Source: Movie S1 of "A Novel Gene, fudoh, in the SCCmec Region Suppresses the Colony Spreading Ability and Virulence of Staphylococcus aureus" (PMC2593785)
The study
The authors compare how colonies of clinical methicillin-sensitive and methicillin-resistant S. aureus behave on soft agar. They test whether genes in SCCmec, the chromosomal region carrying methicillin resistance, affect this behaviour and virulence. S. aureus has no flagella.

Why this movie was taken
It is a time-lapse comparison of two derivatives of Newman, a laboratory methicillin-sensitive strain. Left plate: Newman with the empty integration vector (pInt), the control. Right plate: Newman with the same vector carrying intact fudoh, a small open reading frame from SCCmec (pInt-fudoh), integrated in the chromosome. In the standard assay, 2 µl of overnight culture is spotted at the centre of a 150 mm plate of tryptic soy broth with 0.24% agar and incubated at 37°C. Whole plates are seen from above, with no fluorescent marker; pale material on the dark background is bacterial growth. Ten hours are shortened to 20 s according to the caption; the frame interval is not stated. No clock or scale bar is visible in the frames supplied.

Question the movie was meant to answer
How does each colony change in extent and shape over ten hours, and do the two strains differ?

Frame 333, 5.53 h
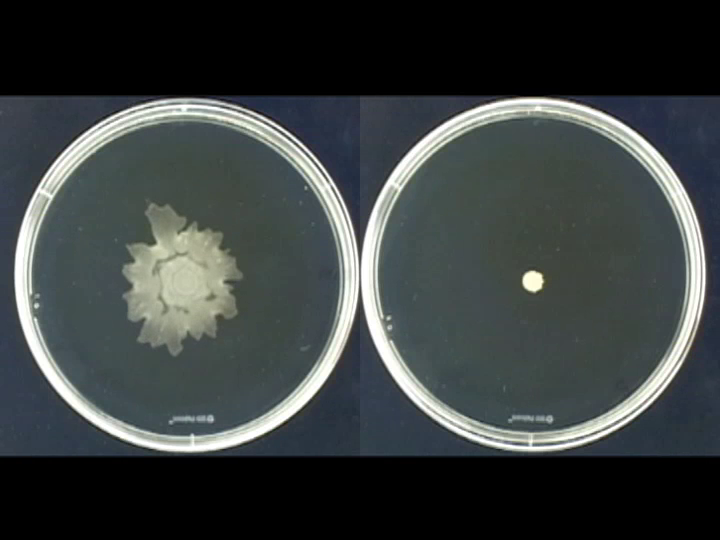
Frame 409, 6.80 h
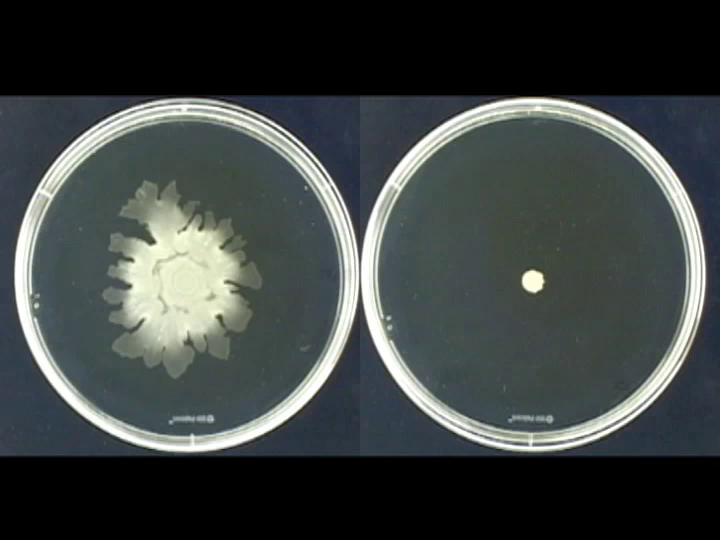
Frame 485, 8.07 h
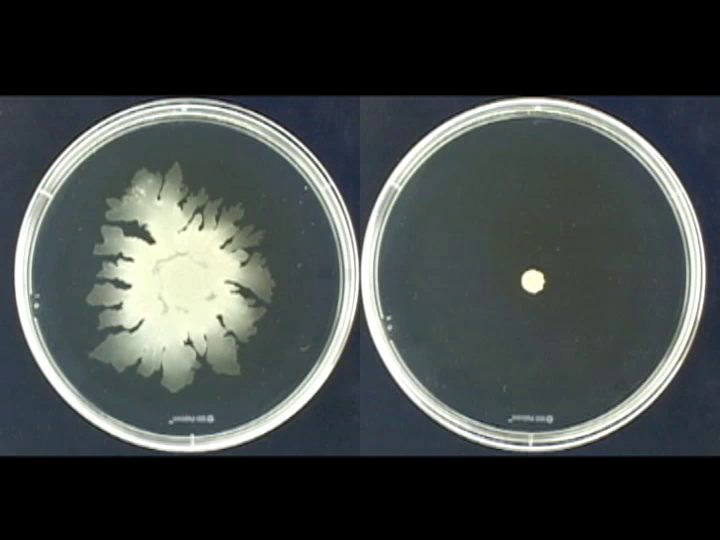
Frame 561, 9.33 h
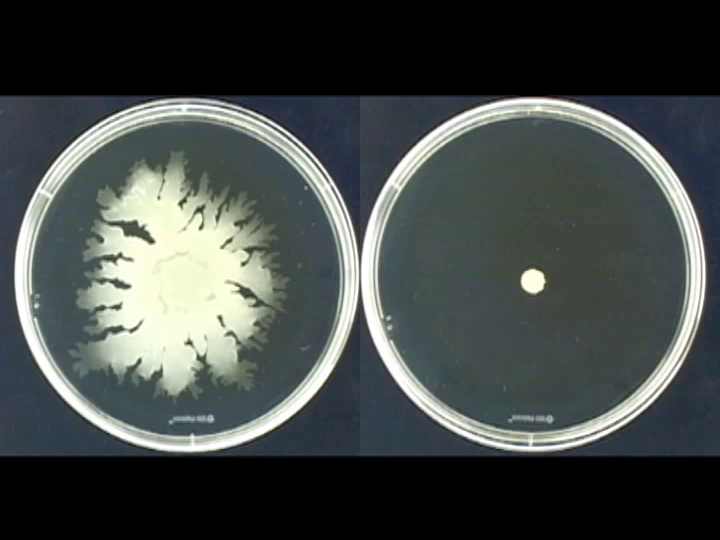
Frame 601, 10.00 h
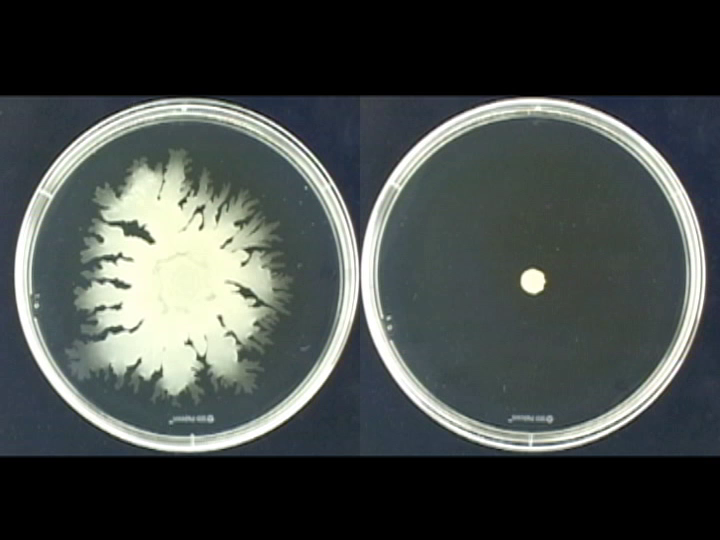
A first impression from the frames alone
Covered area rises at a nearly constant rate for about four hours although the margin lengthens, tips slow and branches become finer. My notes record roughly 1,000–1,200 mm² per hour from about 5.5 to 9.7 h. Over the same period tip speeds fall from about 7–10 to 3–6 mm per hour, and the margin changes from lobes to many fine fingers. If each piece of margin spread by its own local rule, area gain should follow margin length; if biomass drove spreading, gain should accelerate. A near-constant rate suggests a shared, limited supply, such as liquid drawn from the agar, surfactant, or mobile cells, divided among more and more tips. The rate is from the frames; the supply limit is inference.

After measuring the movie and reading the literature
Spreading colony gains area at steady rate
In one movie, a spreading Staphylococcus aureus colony gained about 1,160 square millimetres an hour for four hours while its edge lengthened and its tips slowed, but its sectors did not compete as they would if dividing one strong, steady supply.

The one spreading colony in this movie has two phases. From 3 to 5 h its areal rate climbs from 308 to 988 mm2/h; from 5.4 h until the record stops at frame 583, area rises almost linearly at 1161 mm2/h, R2 0.9996. Eight half-hour rates vary by 5-7%. The outline lengthens about threefold, or twofold when fine roughness is smoothed, and mean tip speed falls from 8.7 to 4.0 mm/h; 10 of 12 sectors are slower at the end. The observation is right, apart from a weak maximum near 6.8 h.

The inference, a limited supply divided among more tips, needs three tests. Two could be run. First, sectors should compensate. They do not: total variance is 1.2-1.5 times the summed sector variances, where simulated full and half-strength quotas give about 0.01 and 0.3, and only 29 of 66 sector pairs are negative; at finer division 77 of 153 are, with 11 of 18 neighbours. Second, sectors whose tips split should slow. Speed fell in 18 of 30 steps with added tips and 44 of 66 without. The third, changing the supply by agar depth, humidity or PSM, cannot be run here. Weak or fluctuating sharing therefore remains possible.

A strict local rule also fails. Sectors with longer outline do gain more, but gain over time is steadier (CV 5-8%) than gain per moving length (CV 15-33%), and whether the moving length is flat or falling depends on the speed cut-off. Averaging 24 independent sectors would give a total steady to about 4%, near the 5.4% seen, so short-term steadiness needs no regulation. It does not explain why slowing and lengthening roughly cancel over four hours.

My best account is common slowing with time while the moving edge stops growing, at about 50%. Tip slowing follows time more than distance. Its cause, drying, depletion or ageing, is untested. Biomass output is a serious rival, since brightness also rises nearly linearly, though it saturates, and liquid cultures have left exponential growth by then.

The source paper plots ten-hour diameters and shows similar branching, with no kinetics in the figures opened. The nearest paper I opened describes linear area growth as common for non-motile colonies; water uptake and early-fast comets in S. aureus are known. What remains new is one measured plateau with a negative sector test; the 2007 paper could not be opened.

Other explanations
A. Fixed shared supply divided among tips: about 10%. For: constant total, slower and more numerous tips, and gain steadier than any moving length; 11 of 18 neighbour pairs negative at 18 sectors. Against: sector ratio 1.2-1.5, outside quotas of half strength or more; 18 of 30 versus 44 of 66 shows no splitting effect. Not excluded: weak quotas (quarter strength reaches about 1.2), or a fluctuating supply masking competition.

B. Biomass production sets the rate: about 25%. For: integrated brightness also rises nearly linearly (720 to 940 thousand grey units per hour), so gain need not accelerate; liquid cultures leave exponential growth by about 4-5 h (Figure S3). Against: brightness is uncalibrated, up to 35% near saturation, and rises somewhat while area rate does not.

C. Strict local rule (fixed speed x margin length): about 10%. For: sectors with longer contour gain more (Spearman 0.51-0.71 at 8 of 8 times, threshold 12). Against: total contour rises 3.7-fold (206 to 760 mm, 5.1-9.1 h) without more gain; rate per length varies by CV 42%.

D. Segmentation or movie artefact: under 5% for the rate. Thresholds 8, 12, 20 agree; frozen frames lie after the window; keyframe jumps recur every 30 frames, with no matching steps. Part of the late perimeter is pixel-scale roughness.

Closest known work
Nearest: PMC12919227 (passages opened; preprint). Same: colony area linear in time, described as observed for many microbes, for non-motile cells. Differs: dense colonies of invariant shape, theory of nutrient-dependent biomass redistribution; ours branches, rides on liquid and starts after a lag. Left as new: a measured areal plateau for one branching S. aureus colony, and its sector test.
PMC5296600 (passages): B. subtilis dendritic swarm, constant expansion speed explained by dividing tip cells; flagellated.
PMC4850448 (passages): S. aureus draws water from agar and floats; PSM needed. Supplies a candidate mechanism; no area rate in passages read.
PMC4683532 (passages): Newman comets at 230-1200 um/h, faster at earlier times; slower and smaller than these tips.
PMC11323471 (passages): spreading then dendrites; perimeter measured, no area kinetics in passages read.
PMC6491038 (passages): fluid-uptake theory, constant radial speed. PMC12632270 (passages): osmotic water drives spreading without propulsion.
PMC5501909, PMC5056675, PMC7026375 (passages): no area time course found.
PMC1899384 (2007 original) could not be opened; a published time course there is not excluded.

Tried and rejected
Threshold 40: loses thin rim and plateau. Total perimeter as predictor: resolution-dependent, mostly stalled clefts. My first claim that gain per moving millimetre is steady: holds roughly only for the 1 mm/h cut-off after 6.5 h; at 3 mm/h the moving length falls, so narrowed. Threshold 20 sector ratio 2.2-3.2: shared fluctuations, opposite of compensation, possibly rim detection. Radius as cause of slowing: weak correlations that change sign. Sector gain against radius: rho 0.8 before 7 h, about 0.2 after 8 h, expected partly from geometry. Brightness as absolute biomass: saturated. Windows starting at 9.5 h: truncated by end of record.

